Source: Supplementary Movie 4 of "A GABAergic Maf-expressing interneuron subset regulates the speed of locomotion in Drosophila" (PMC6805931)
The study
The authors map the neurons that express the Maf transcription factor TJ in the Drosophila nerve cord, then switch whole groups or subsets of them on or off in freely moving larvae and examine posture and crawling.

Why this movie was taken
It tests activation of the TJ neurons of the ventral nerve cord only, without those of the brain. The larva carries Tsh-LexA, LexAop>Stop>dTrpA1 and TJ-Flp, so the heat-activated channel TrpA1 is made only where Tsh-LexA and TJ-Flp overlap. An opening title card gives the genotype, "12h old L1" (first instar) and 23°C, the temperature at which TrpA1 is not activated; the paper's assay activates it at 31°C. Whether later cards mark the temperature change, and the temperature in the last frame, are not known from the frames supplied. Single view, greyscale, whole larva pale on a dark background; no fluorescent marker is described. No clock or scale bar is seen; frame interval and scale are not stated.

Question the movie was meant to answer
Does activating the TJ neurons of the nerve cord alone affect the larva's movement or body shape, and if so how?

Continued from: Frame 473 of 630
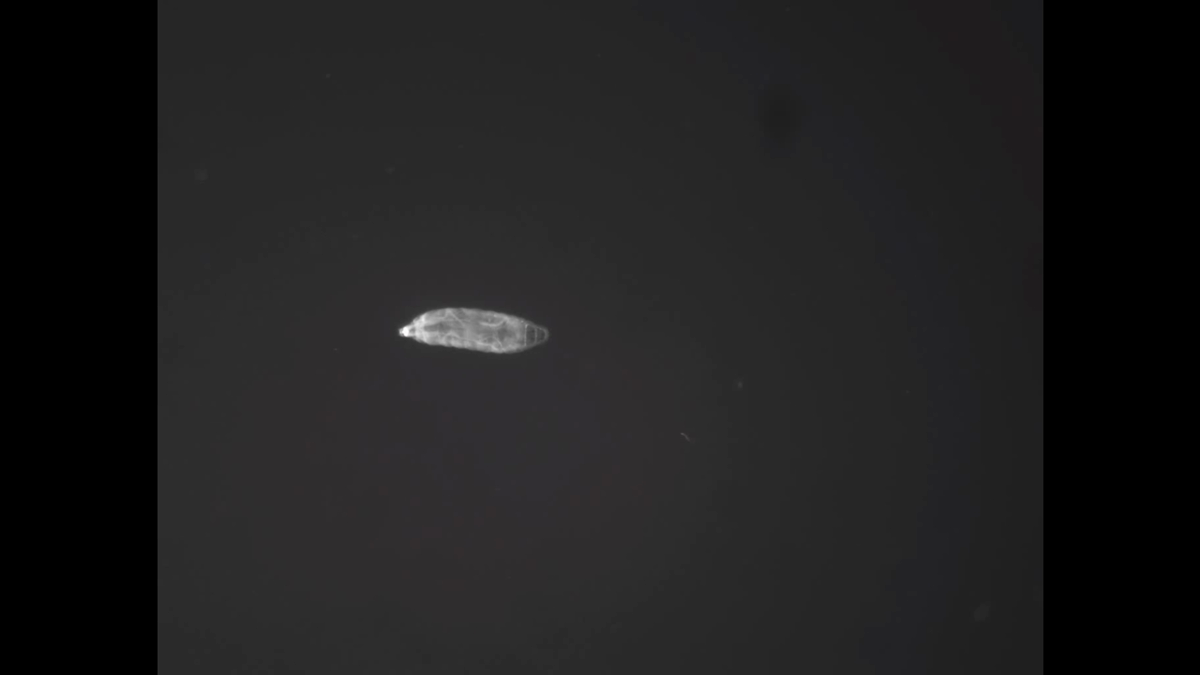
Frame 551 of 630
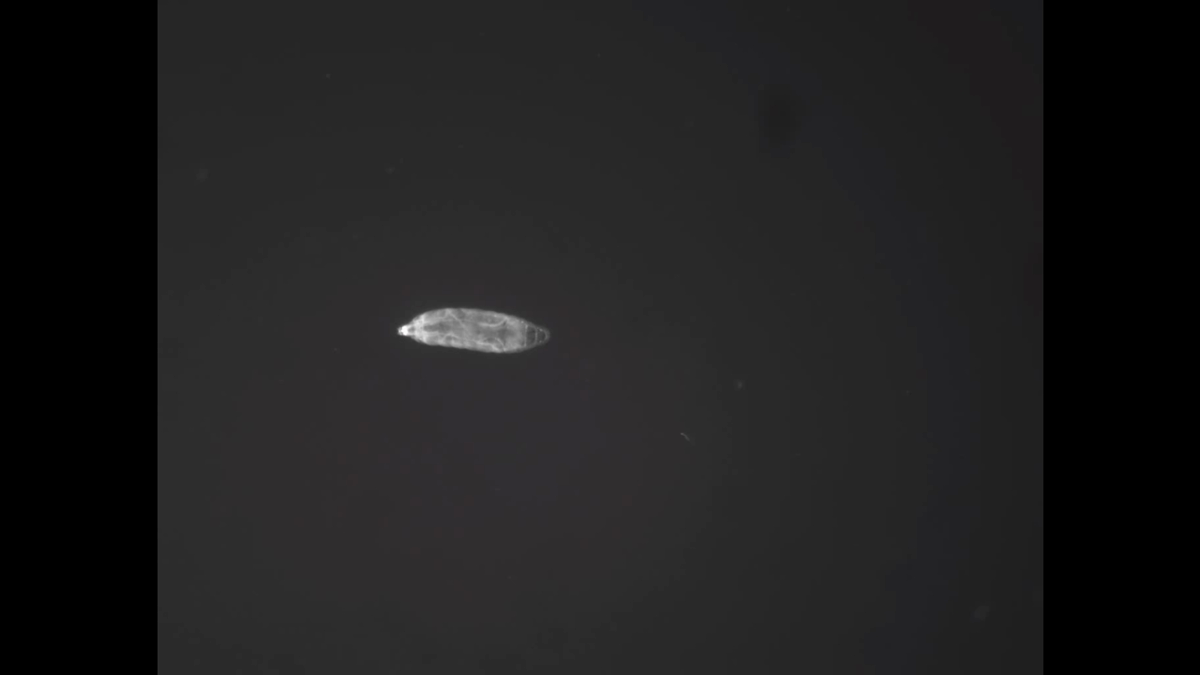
The larva remains immobile at 31°C, so its nerve cord still produces no wave that moves the body. Both ends stay in place, the trunk keeps its length and width, and the slight differences at the tips are too small to count as head sweeps or strides. Since its first view at this temperature it has gone about 156 frames without advancing, time for roughly nine baseline strides, which makes an ordinary pause less likely.

The lack of recovery fits TrpA1 holding the cord's TJ neurons depolarised while the heat lasts, with no sign that the circuit compensates.

The fixed outline shows no alternating contraction and relaxation, but it does not settle rigid, tonic contraction against limp paralysis. The wavy tracheae could reflect a shortened body, yet they were also wavy at 23°C. Turning or head casting is absent too, so the block probably extends beyond peristalsis.

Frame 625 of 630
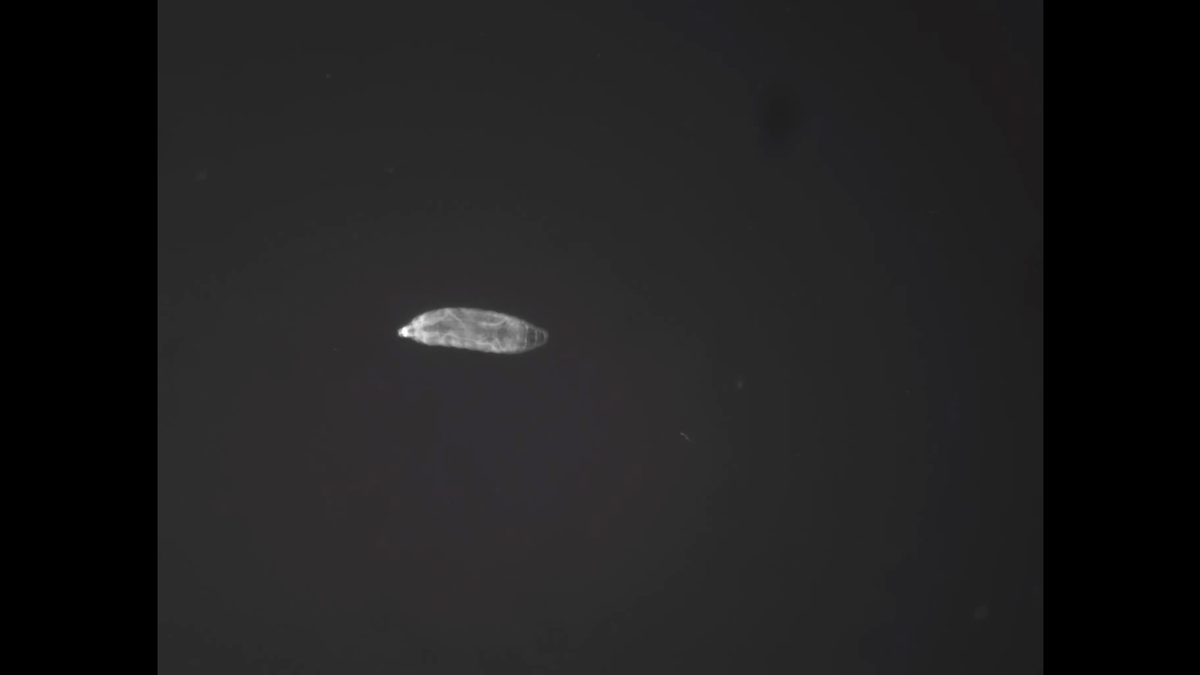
The larva stays immobile at 31°C to almost the end of the movie, so forced firing of the cord's TJ neurons probably still prevents any productive motor wave. Both ends hold their place along the body axis, the stout trunk keeps its outline, and the tracheae and the lines near the head do not slide as they would in a wave. Since its first view at this temperature it has stayed put for about 230 frames, time for roughly 13 baseline strides.

The contrast with the 23°C crawling suggests that activating TJ neurons in the cord, without those of the brain, is enough to stop locomotion. The arrest is stable and shows no twitching. The two tips have drifted a further 1 percent or less of body length to the same side, leaving a barely visible bow, far slower and shallower than a turn.

Maintained contraction could explain the short, stout shape, but motor inhibition remains possible because muscle tension is not visible. Heat alone is unlikely, since a companion larva of the same age without TJ-Flp crawls at 31°C. No return to 23°C is shown, so reversibility cannot be judged.

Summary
In larvae, nerve cord interneurons time the motor neurons of each segment so that contraction travels from tail to head. At 23°C (card at frame 1), with TrpA1 expected to be closed, the larva had a working crawling circuit. It made four strides and then bent sharply to one side by frame 151, left the turn on a new heading by 207, and strode forward through 307. The rear bunched while the head was extended, thickening passed forward, and the head then lunged. Strides were regular, about 18 frames each, and gained roughly a quarter of a body length. The stillness from 307 to the next card is a held image, not behaviour.

The card at frame 325 announces 31°C, which should open TrpA1 and hold the cord's TJ neurons depolarised. From its first view at 395 to 625, the larva stayed in place with a short, stout trunk and a nearly straight outline. It made no stride, turn, head sweep or visible twitch over about 230 frames, time for some 13 baseline strides. The onset of the arrest was not captured.

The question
This movie answers the question partly. The movement result is clear within the movie: crawling and turning at 23°C (frames 73–307) give way to sustained immobility at 31°C (395–625). Activating the cord's TJ neurons, without those of the brain, is therefore probably enough to stop locomotion. The paper's companion clips support this. A larva of the same age without TJ-Flp, carrying a different LexA driver (Movie 5), keeps crawling at 31°C, so heat alone is an unlikely cause. A larva with all TJ neurons activated (Movie 3) is also immobile, so the brain cells do not seem to be needed. Each clip shows one animal.

The effect on body shape is less certain. The 31°C larva is about 8 percent shorter than the crawling average, shorter than any straight posture sampled at 23°C, and about 4 to 8 percent broader, without a sideways curl. It may be a different animal, and a dorsal or ventral bend would be hard to see. The movie has no return to 23°C, and it does not test whether the brain's TJ neurons also contribute.

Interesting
First, the immobile trunk is short and stout, with sharply narrowed ends. This could mean sustained muscle drive in the trunk segments, where Tsh-LexA acts, with weaker drive at the ends. In other work, forcing one class of inhibitory premotor interneurons to fire stops crawling but relaxes the body (PMC4559423), so a shortened body hints at net excitation. Confidence is low, because anatomy or a different animal could explain it. Muscle calcium imaging or motor nerve recording while warming would separate maintained contraction from limp paralysis.

Second, head sweeps disappear along with crawling. The TJ cells may act on motor output shared by both behaviours, rather than only on the wave generator. The absence is certain within this clip; the interpretation is tentative. Activating only the TJ motor neurons does not reproduce the arrest in the companion Movie 6, where the larva still crawls at 31°C, so TJ interneurons, alone or together with motor neurons, probably matter. Activating interneuron subsets at this stage could show which ones.

Third, the arrest shows no visible recovery, but both tips drift slowly to the same side by about 2 percent of body length between 395 and 625. Residual weak muscle tone is possible, as is passive settling; confidence is low. Higher magnification, cooling back to 23°C and heated Tsh-LexA controls lacking TJ-Flp would test this, along with reversibility.

